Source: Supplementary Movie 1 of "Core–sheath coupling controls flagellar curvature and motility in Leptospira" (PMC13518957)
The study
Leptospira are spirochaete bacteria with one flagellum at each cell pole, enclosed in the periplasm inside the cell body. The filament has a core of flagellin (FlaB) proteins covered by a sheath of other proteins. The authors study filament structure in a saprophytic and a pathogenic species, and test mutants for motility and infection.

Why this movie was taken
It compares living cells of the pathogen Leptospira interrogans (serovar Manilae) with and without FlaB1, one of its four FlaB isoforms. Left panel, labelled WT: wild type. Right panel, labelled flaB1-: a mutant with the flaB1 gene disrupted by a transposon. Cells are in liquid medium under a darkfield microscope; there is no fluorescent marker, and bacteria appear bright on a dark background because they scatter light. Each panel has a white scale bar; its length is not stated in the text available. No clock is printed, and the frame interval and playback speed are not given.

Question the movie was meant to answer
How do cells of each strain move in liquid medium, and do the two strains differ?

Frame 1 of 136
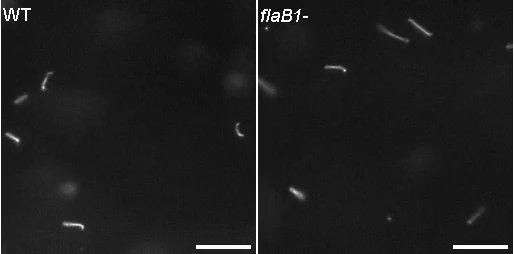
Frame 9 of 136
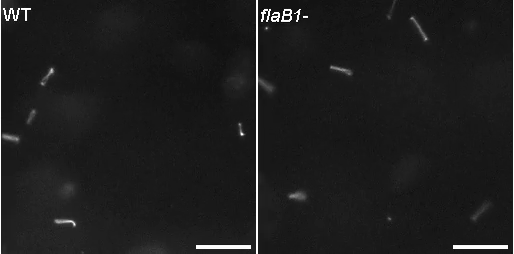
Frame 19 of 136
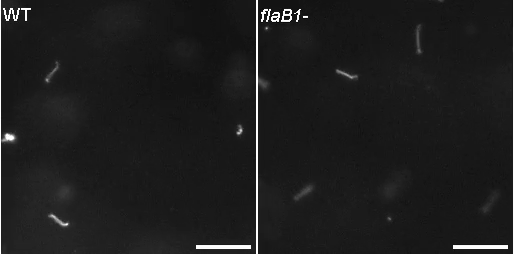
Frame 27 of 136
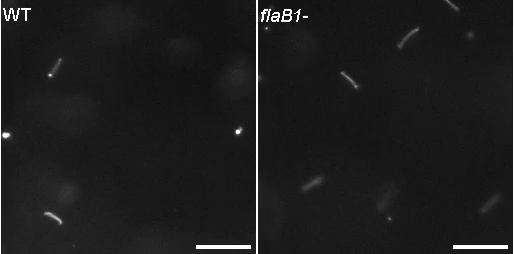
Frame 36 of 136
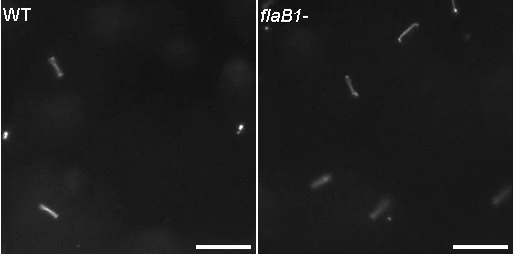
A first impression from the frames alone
Mutants swim straight while out of focus and start curving clockwise as they become sharp. Frames: the lowest mutant starts strongly blurred and keeps an almost straight course for about three body lengths until roughly frame 43. As it comes sharply into focus (frames 43-51) it begins its tight clockwise loop. The long mutant likewise slides straight while faint (about frames 43-66), then its axis starts to turn clockwise as its ends become clear (70-78). Inference: the focal plane lies near a glass surface, and arrival there switches on circling. This is more specific evidence for a surface cause than the shared handedness alone.

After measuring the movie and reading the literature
One blurred Leptospira started circling once in focus
One mutant bacterium swam nearly straight while blurred and began a clockwise loop just as it came into focus, but this happened clearly in only one cell and other cells swim straight while sharp or loop while slightly blurred, so the movie cannot show that reaching the glass switches circling on.

The question is whether leptospires swim straight in open liquid and begin to circle on reaching the glass. What would settle it, true height and a reversed sense at the opposite glass, is not in this movie. The test that could be run went against a general rule: over 37 moving windows from 11 tracks, sharpness does not predict turning (rho -0.11). Of five passages from blurred to sharp, one begins a sustained loop.

That one is described accurately. The lowest mutant travels about 71 px in frames 1-41 with almost no excess path. Around frames 43-47 it becomes as sharp as its neighbours and its turning rate rises from about zero to 10 degrees per frame, clockwise. Its leading end sharpens first, so it arrived tilted and then levelled. A swimmer meeting a boundary would look like this, but that is inference.

The long mutant is weaker. It is only mildly defocused when 'faint'. It turns 32 degrees as it sharpens, then swims straight while sharper still before turning again; over its track the two are unrelated (rho -0.07). The other three passages were nearly stationary cells, and one turned anticlockwise.

Counterexamples run both ways. Five windows in three tracks are sharp and straight. Eight moderately blurred windows in three tracks turn more than 60 degrees. The upper wild-type cell (rho +0.79) and another mutant (rho +0.48) turn more when wider, though rotation itself blurs an image. Strongly blurred cells turn little, at most 28 degrees per window, but there are three.

Two facts keep a wall effect alive. Seven of eleven moving tracks turn only clockwise, in both strains; one does both, one only the other way, two neither. And a sharp speck in the mutant panel is fixed to 0.05 px while a free particle jitters. If it is stuck to glass, the focal plane is near a surface; optical dirt cannot be excluded, and the wild-type panel has no such marker.

So the coincidence is seen in one cell; the surface and the cause are untested. Focus gives unsigned, coarse height, and turning is intermittent.

The paper reports speed only and says the strains look alike in liquid; Supplementary Fig. 7 shows agar and survival data. Straight in bulk and circling at walls is known for E. coli and tracked in 3D for Pseudomonas. I found no description for Leptospira in what I could search, so if real it is a new case of a known kind.

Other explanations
1. Coincidence (about 35%): turning is intermittent and the cases were picked because turning met focusing. For: rho -0.11 pooled, 1 of 5 events, pulsed turning in cell B. Against: cell A's onset is within about 5 frames of focus; handedness is biased.
2. Cell-end shape or gyration state sets curvature, without height (about 15%). For: bent ends visible; end shape follows gyration (PMC8837006). Against: alone it does not give a shared sense. Not measured here.
3. Projection of a tilted cell hides curvature (about 5%). For: cell A is tilted while blurred. Against: its centroid path is straight independently of axis.
4. Opposite rule, more curved when less sharp. For: WT 5 rho +0.79 (width 3.0-3.1 straight, 3.5-4.1 looping) and mutant 11 rho +0.48; WT 8 turns 131 deg at width 4.5. Against: motion blur at 20 deg/frame also widens the image; cell A has rho -0.50.

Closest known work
Nearest: PMC6759568 (opened by keyword), 3D tracking of Pseudomonas aeruginosa: straighter runs in bulk, more direction changes and circular tracks at the surface. Same comparison, with true height; different organism with an external flagellum.
PMC4438609 (opened by keyword): E. coli straight in bulk, clockwise near a solid wall, anticlockwise at a liquid-air interface, from counter-rotation of body and flagella.
PMC8837006 (opened by keyword), Leptospira motility review: swimming, crawling, end shapes; no wall-induced circling in the passages read.
PMC7434897 (opened by keyword): Leptospira reversals at a liquid-gel border, not circling.
PMC5953323 (opened by keyword): plots Leptospira trajectories, in-focus cells, for speed.
PMC7419657 (opened by keyword): Leptospira crawling; no circling found. PMC7065911 (opened by keyword): filament curvature, not paths. PMC5155295: abstract only.
Left as new: only a hint, from one clear cell, that the same may hold for a spirochaete with internal flagella.

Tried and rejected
General sharpness-curvature relation: null. Focus-in events: 1 of 5 supports, 1 goes against, 3 give small changes, and only 2 of 5 cells were travelling. Wild-type replication: opposite sign in WT 5 (+0.79) and also in mutant 11 (+0.48), partly explicable by motion blur. Foreshortening as a tilt gauge: length 21-30 px apart from one 34 px reading at frame 59, no clean trend, rejected. 'Strongly blurred cells never turn': not strictly true; two windows exceed 15 deg in a check, cell 11 at -28 and cell A at +19 (one in a check with smoothed width), in only 3 cells. Splices: no repeated frames or global jumps seen; frame differences rise after 79 and peak at 109-111 in both panels, after the onset. Drift: excluded by the static speck, mutant panel only; no such speck in the wild-type panel. A second speck was measured at wrong coordinates and is not used. A check printed only edge pixels and was repeated as 34.

